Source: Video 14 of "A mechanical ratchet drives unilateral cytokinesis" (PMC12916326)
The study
The authors examine how the very large, yolk-anchored cells of the early zebrafish (Danio rerio) embryo divide with an actin band that covers only part of the cell and has loose ends. They use live imaging, laser cuts, drugs and measurements of cytoplasm mechanics. They call the phase when microtubule asters span the cytoplasm interphase, and the phase when asters are gone and spindles form M-phase; a cycle lasts about 15-20 min.

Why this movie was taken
To follow one dividing embryo at low magnification over more than one cell cycle; no drug or laser cut is mentioned. Left: microscope image, actin in yellow-orange, microtubules in grey. Elsewhere in the paper these are utrophin-mCherry and DCX-GFP; probably the same here, but not stated. Right: a drawn schematic with a time arrow marking interphase and M-phase; it is not data. Title and text cards are included. The authors say it is shown in one piece and as a step-by-step walkthrough, so times may repeat. Clock in minutes (last frame 40 min); frame interval not stated. Scale bar 100 µm.

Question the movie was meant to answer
How do the actin band, the cell surface and the microtubules change over time as the cell cycle proceeds?

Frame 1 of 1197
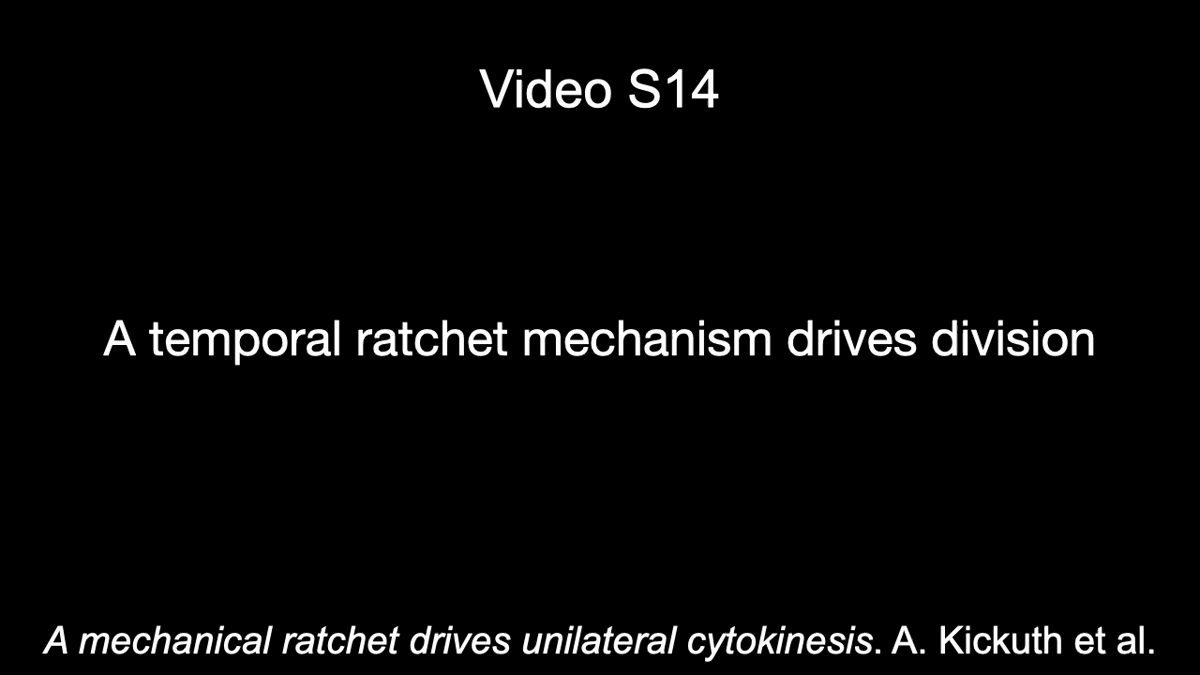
The early zebrafish embryo divides as a disc of cytoplasm sitting on a huge yolk, so each blastomere is hundreds of micrometres wide and remains open to the yolk on its lower side. In other animal cells, a closed actomyosin ring constricts the equator. Here the yolk prevents closure, and the cell instead builds an actin band across its upper surface that ends freely on both sides and must pull the furrow inward without a complete loop. Microtubule asters fill the cytoplasm in interphase and, as known from work in fish and frog embryos, mark where the furrow forms between them; in M-phase they give way to compact spindles. Because a cycle takes only about 15–20 minutes, one furrow may still be ingressing when the next M-phase begins.

The movie will follow actin and microtubules together through more than one cycle, asking when the band forms, holds and ingresses relative to aster growth and loss. The authors' title, a "temporal ratchet", proposes that division advances in steps, probably with aster-filled, stiffer cytoplasm anchoring the band and softer M-phase cytoplasm letting it move in. This opening frame is only the title card, so the embryo's cell-cycle state cannot yet be read.

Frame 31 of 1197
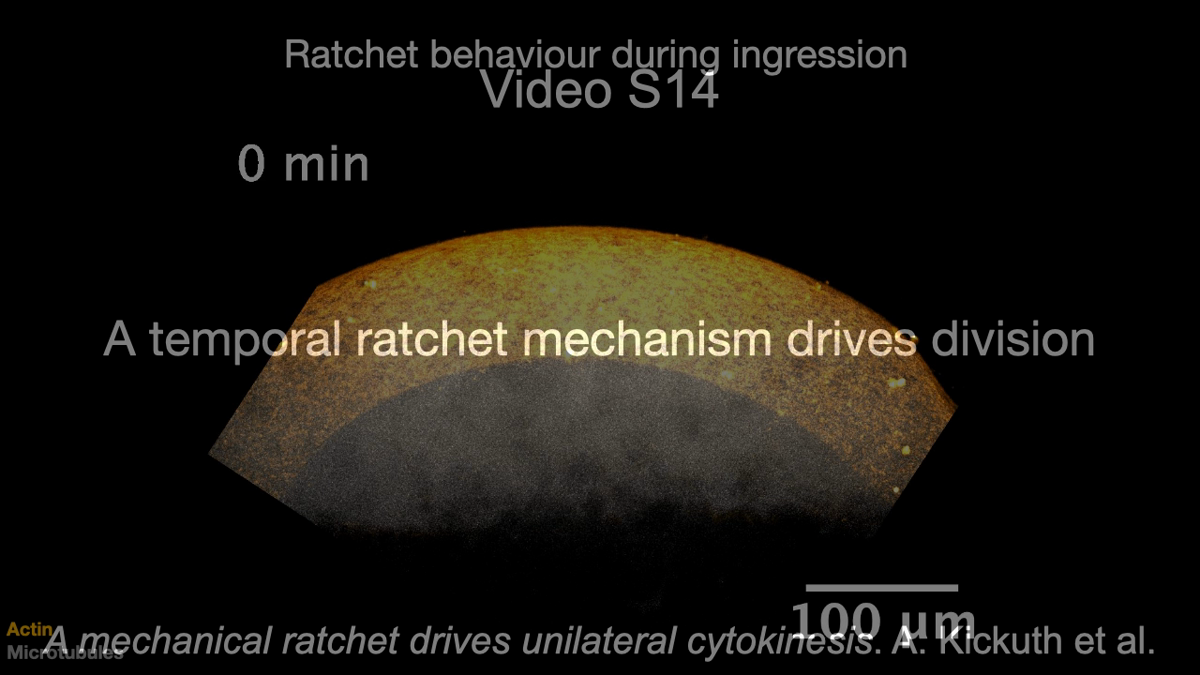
At the start of the recording (0 min), the embryo has not yet begun to cleave in this view. Its surface forms one smooth dome, with no indentation and no actin band crossing it. Actin instead forms a fine, speckled meshwork over the whole visible surface, as expected of a cortex whose contractile material has not yet been gathered into a furrow. The visible cap is nearly 500 µm wide, which shows how far any band will have to reach.

Beneath the cortex, the face showing the cell interior carries a diffuse, mottled microtubule signal, with no clear asters or spindle. The cell could be in M-phase or just leaving it, before the next asters expand, but at this magnification that is a guess. The smooth, undivided surface fits a one-cell embryo before its first cleavage, though a large blastomere between furrows is also possible. The embryo is only fading into view, so the rising signal does not mean that actin or microtubules are assembling.

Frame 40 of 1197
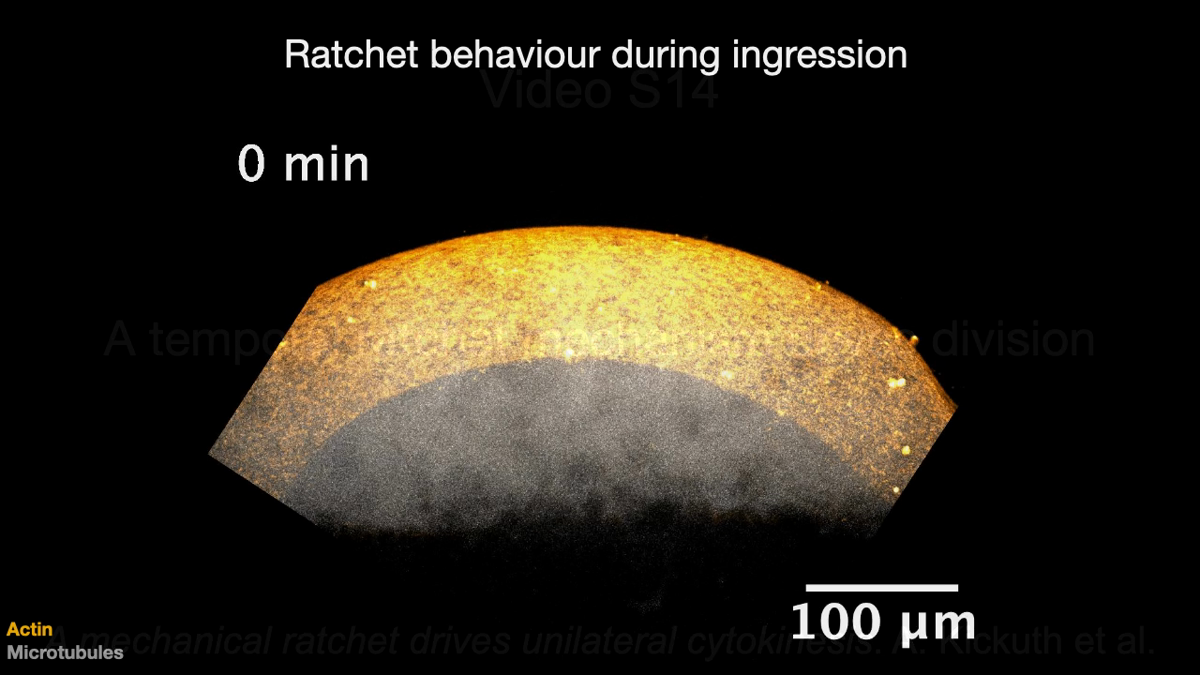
The embryo has not changed: the clock still reads 0 min and the same cortical speckles stay in place, so the stronger signal is only the end of the fade-in. The clearer view does firm up the starting state. Cortical actin is still a continuous speckled mesh on an unindented dome, with no band or furrow. Its signal is stronger near the top of the dome, but this broad gradient could simply reflect how the curved surface is viewed, so it is not evidence that contractile material is gathering there.

In the interior, the microtubule signal spreads through the cytoplasm without resolvable rays or a spindle, so the cell-cycle phase remains open. Dark patches interrupt it, most of them toward the yolk, and are probably yolk granules that exclude microtubules where cytoplasm and yolk mix without a membrane between them. That open lower border is where a closed ring could not form.

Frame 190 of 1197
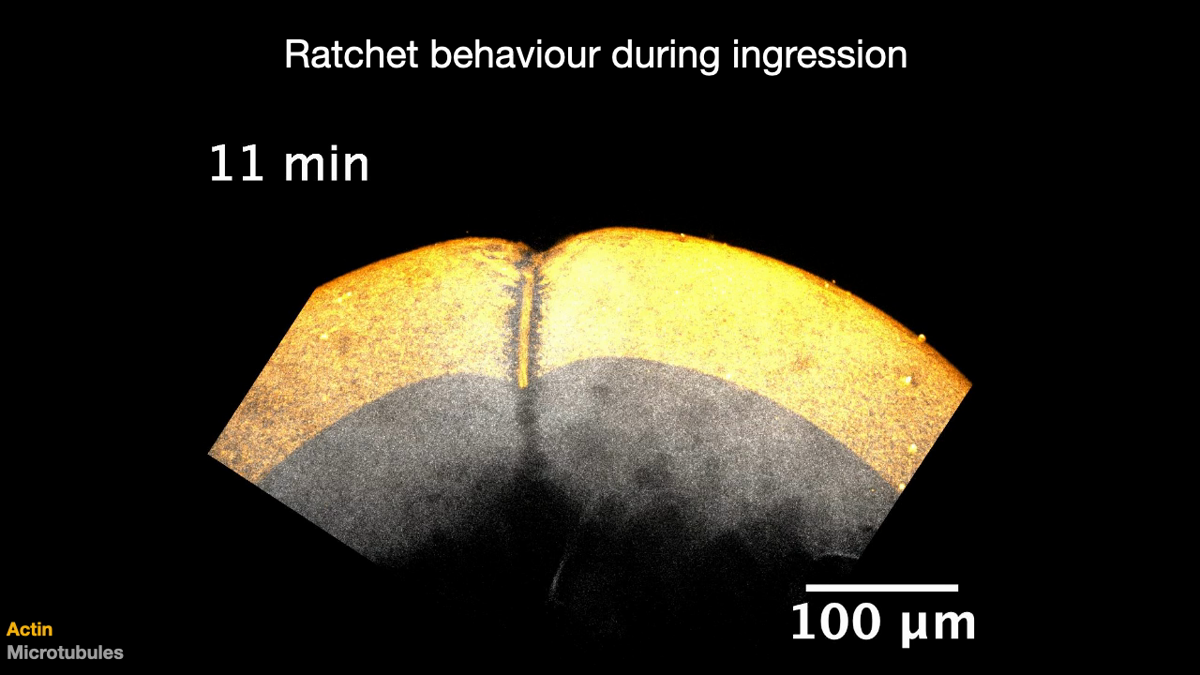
The embryo has entered interphase and begun to cleave. By 3 min a microtubule-poor line splits the cytoplasm, with microtubules filling both sides, so two asters have probably expanded until they meet here. Fixed zebrafish embryos show the same microtubule-free zone at the starting furrow (PMC2686166). A faint actin line appears along the same plane, and the surface begins to dip there, clearly by 4–5 min, in line with asters positioning the furrow.

From 5 to 7 min the actin sharpens into a narrow, straight band flanked by actin-poor strips, as if contractile flow draws cortical filaments inward, though local disassembly could also clear them. The band keeps strengthening, and the surface folds into a clear notch by 11 min. Ingression is still shallow, so band assembly runs ahead of inward movement, probably because aster-filled cytoplasm resists deformation.

Cortical actin also rises outward from the top of the dome over the first five minutes. The gradient seen at the start therefore probably includes real enrichment and not only an effect of viewing angle; it may follow the expanding asters.

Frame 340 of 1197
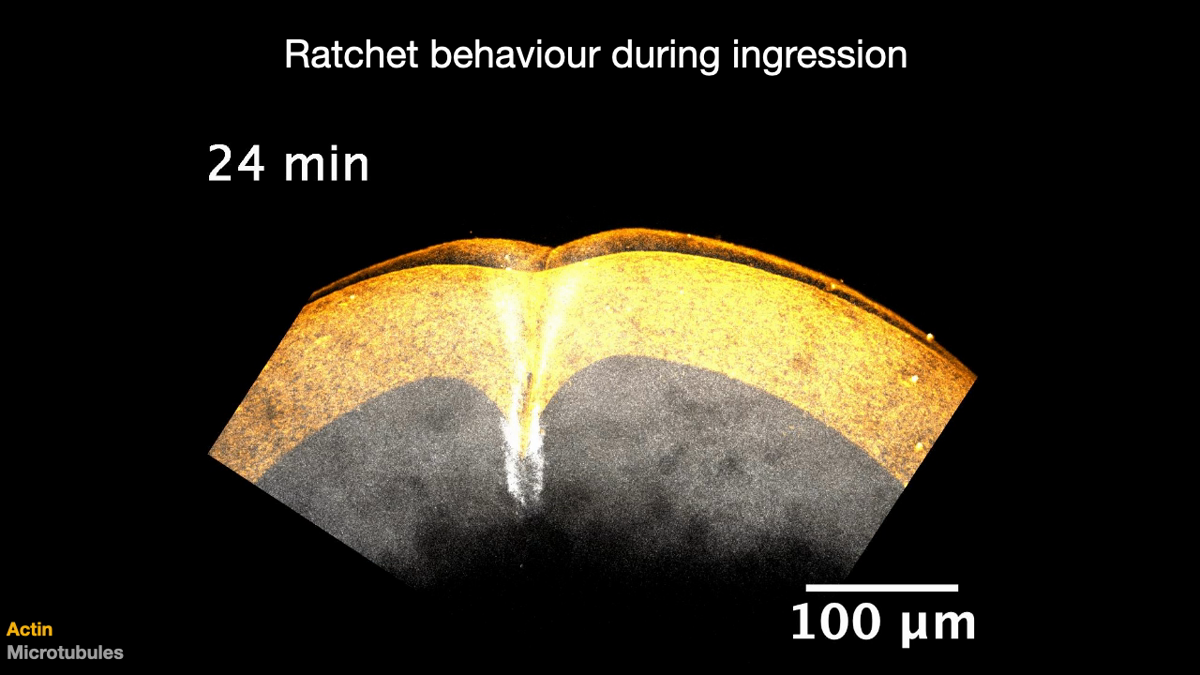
The embryo passes through M-phase, and the furrow makes its main inward advance and then slips back slightly. At 14 min, compact microtubule spots appear in both daughter cells, probably next-division spindles seen end-on. They are brightest at 16–18 min and gone by 22 min. While they are present, the diffuse aster signal thins at first, the notch stays deep and the band's leading edge moves in roughly 40 µm, faster than before. It slows after 20 min, then retreats by about 10 µm from 22 to 24 min. This fits softer M-phase cytoplasm yielding to the band, though stiffness is not visible here.

Actin changes place with the cycle. Cortical actin fades by 14 min, small actin clumps appear through the cytoplasm from 14 to 20 min, and cortical actin recovers by 22–24 min as the clumps vanish. What the clumps are is unknown.

Microtubules gather beside the furrow and sharpen into dense walls by 22 min, resembling the zebrafish furrow microtubule array, thought to support local membrane addition (PMC2686166). From 22–24 min an actin-poor strip opens along the dome's crest, probably flanking the second, perpendicular furrow, consistent with a new interphase.

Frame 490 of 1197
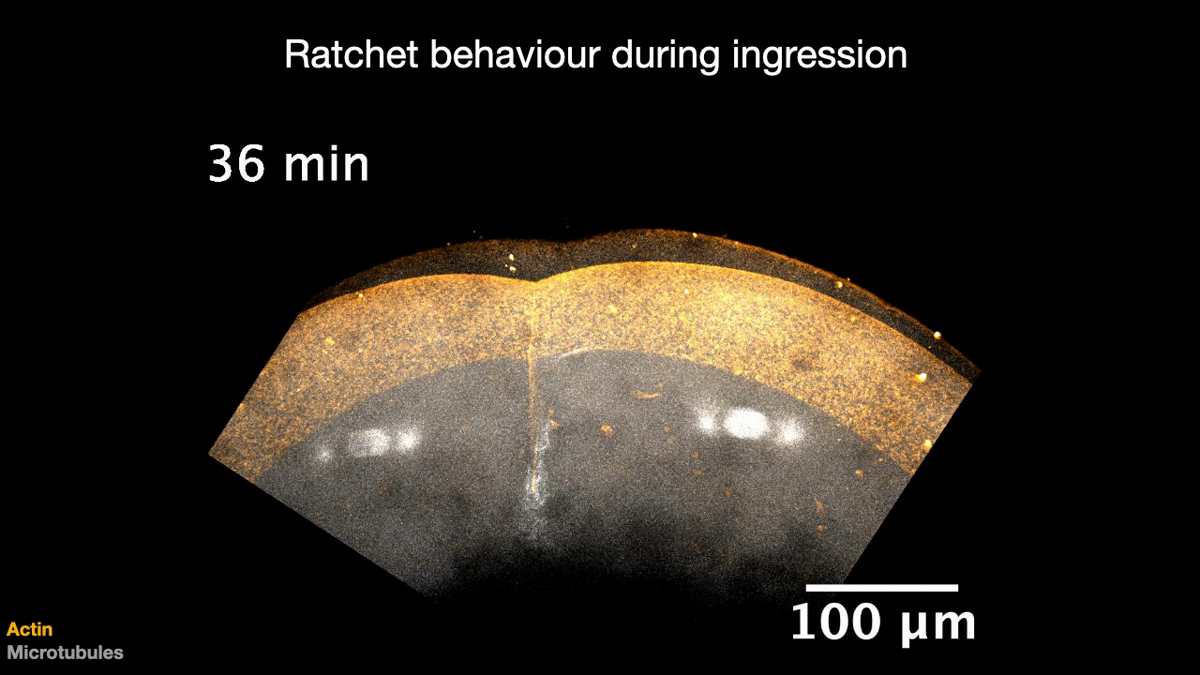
The embryo completes a second hold-then-advance step. From 24 to 31 min, while diffuse microtubules fill the cytoplasm, the actin band's tip stays almost still. Paired spots, probably spindle poles, emerge at 31–32 min, and spindles are clear in both cells by 34 min. From about 31 min cortical actin fades, the aster signal thins away from the furrow, and small actin clumps return to the cytoplasm. The tip moves in by roughly 20 µm by 36 min. Stalling in interphase and ingressing in M-phase supports the ratchet, although softening is still inferred from timing.

The spindles now lie lengthwise across the view, perpendicular to the furrow, so the spots at 14–18 min were plausibly end-on spindles of the intervening, perpendicular division.

The furrow also matures. Its dense microtubule walls disperse by 28 min into broad flanking clouds, which strengthen until about 32 min and are lost by 35 min. The open cleft then closes to a thin line as the daughters press together, probably adhering, and band actin dims by 36 min. Microtubules regather near the tip at 34–36 min, possibly starting another furrow array.

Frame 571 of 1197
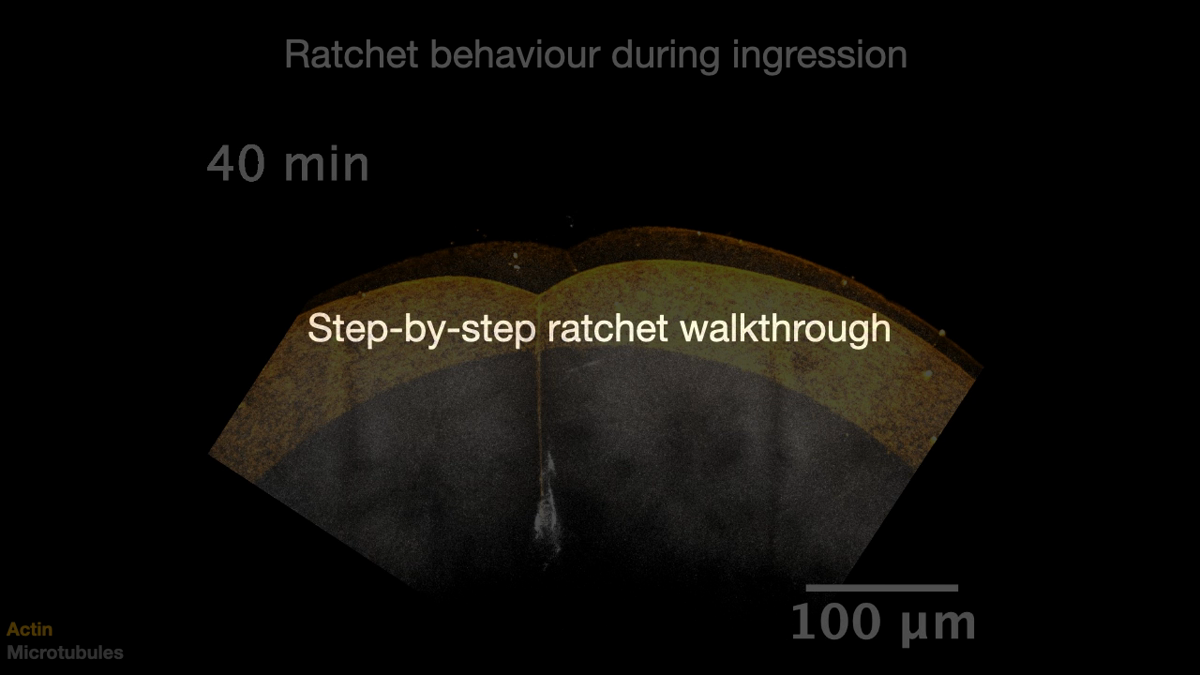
The embryo leaves its second recorded M-phase through what looks like anaphase and re-enters interphase, completing the cycle. In each cell the two spots flanking the spindle move apart and broaden from 36 to 38 min, as spindle poles do when they grow asters. In the right-hand cell they separate from about 50 to 65 µm. The spindle's bright middle then splits, and its halves move from about 15 to 25 µm apart by 39 min before fading at 40 min. Diffuse microtubules refill the cytoplasm, and cortical actin rises with them, as in the previous interphase.

By 39–40 min a microtubule-poor line passes between the separated halves, parallel to the central furrow. These lines are probably aster boundaries setting the next cleavage planes. A faint actin stripe lies along one of them by 40 min, possibly a first trace of a band.

The dense microtubules around the old furrow's tip shift inward by roughly 20 µm, about half of it between 39 and 40 min, while asters are already returning. They stand still only at the last time point, so the advance outlasts the spindle and the final hold is barely recorded. The later dimming is only the transition to the walkthrough.

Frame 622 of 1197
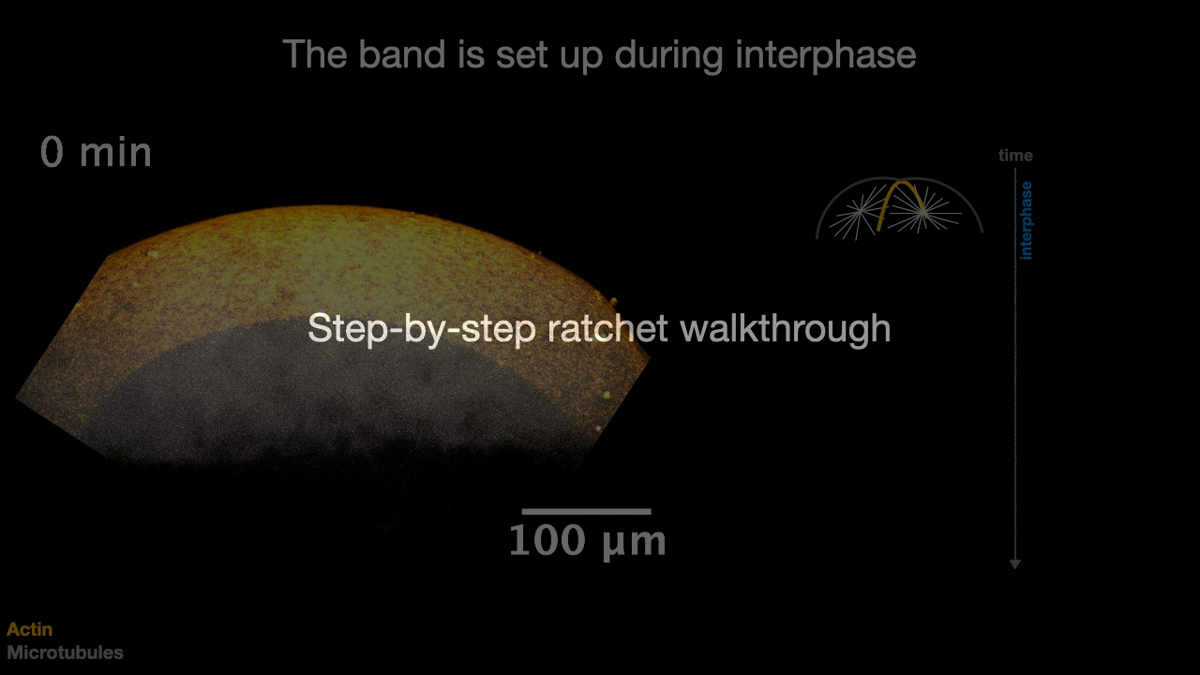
The embryo has made no new progress here: the recording restarts at 0 min for the walkthrough, so the cleaved two-cell view gives way to the same smooth, uncleaved dome. This is a replay and not a second embryo or cycle.

What is new is the authors' reading of this starting state. They label it interphase and draw two asters with an open-ended actin arc between them, the band being set up where the asters meet. That makes my early suggestion of M-phase less likely, and an early interphase with asters still expanding more so. The embryo itself does not yet show the drawn arrangement: cortical actin is still a speckled mesh without a band, and microtubules remain diffuse, without resolvable asters. The drawing therefore probably anticipates the boundary and faint actin line that appeared by 3 min, when cortical filaments began to gather.

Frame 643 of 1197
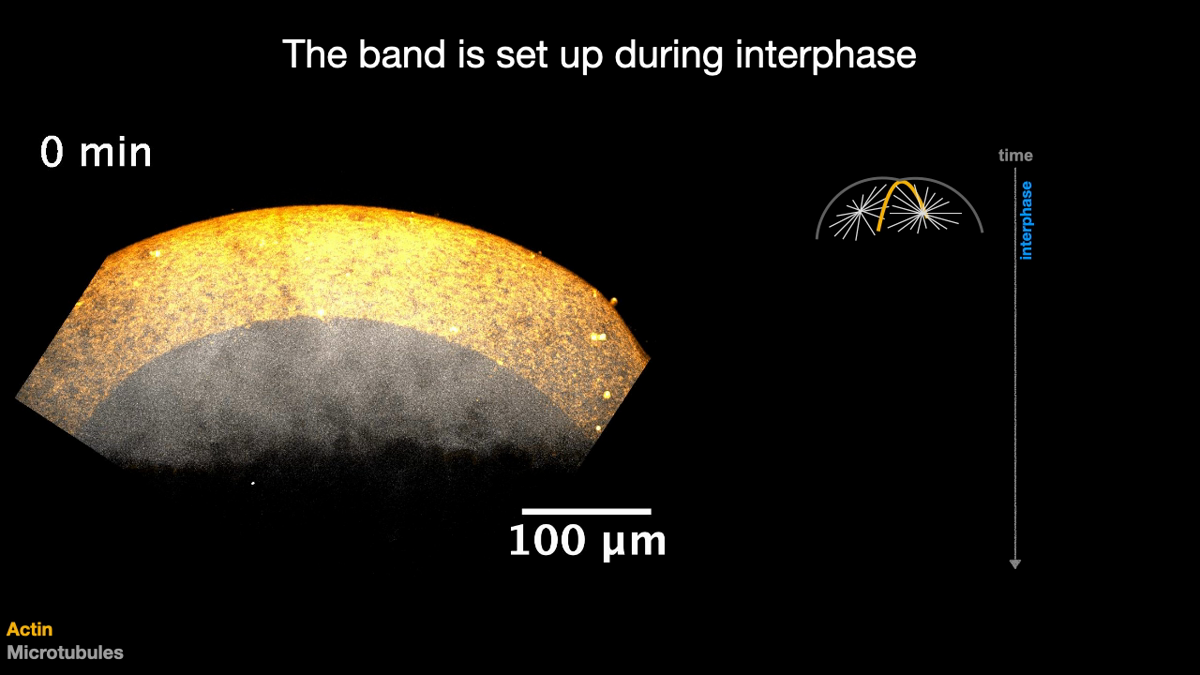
The embryo is still at the start of interphase, and most of the brightening is the walkthrough fading in over a held 0 min image. Only at the end does the recording move on, still within the first minute. Cortical actin then looks somewhat stronger near the crest of the dome, and a faint, straight edge runs down the cortex there, where the speckled mesh had been more even.

This edge may be the earliest trace of cortical filaments organising along the future furrow, slightly before the actin line I noted by 3 min. It rests on a single time point and could instead be uneven signal across the curved surface, so later frames must show whether it sharpens in place.

The surface remains unindented, and the microtubules remain diffuse without a clear boundary between asters. The embryo therefore does not yet show whether aster contact precedes the first gathering of actin, as the authors' drawing implies.

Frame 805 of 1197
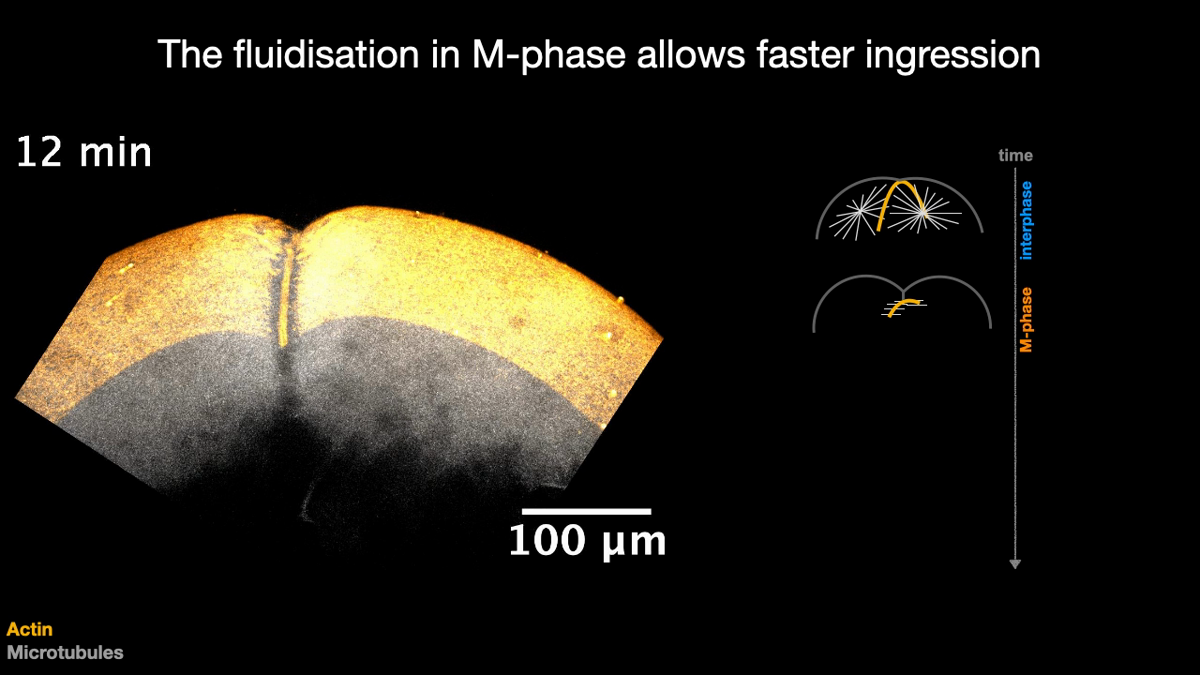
The embryo builds its first band during interphase and reaches the switch to M-phase. The faint cortical edge from the first minute persists and sharpens in place, so it probably was an early trace of the furrow. By 2 min it is a faint actin line above a microtubule-poor boundary between the asters, too close together in time to show which came first.

The band is distinct by 7 min, bordered by actin-poor strips, and the surface then folds gradually into a notch. The band's tip creeps inward only by roughly 10–15 µm between 7 and 12 min, while diffuse microtubules still fill both sides.

At 12 min cortical actin turns sparser and more speckled away from the furrow, so its loss starts before the spindles seen at 14 min. The authors label this M-phase and attribute faster ingression to fluidised cytoplasm. The main advance has yet to come in this replay, and fluidity itself cannot be seen.

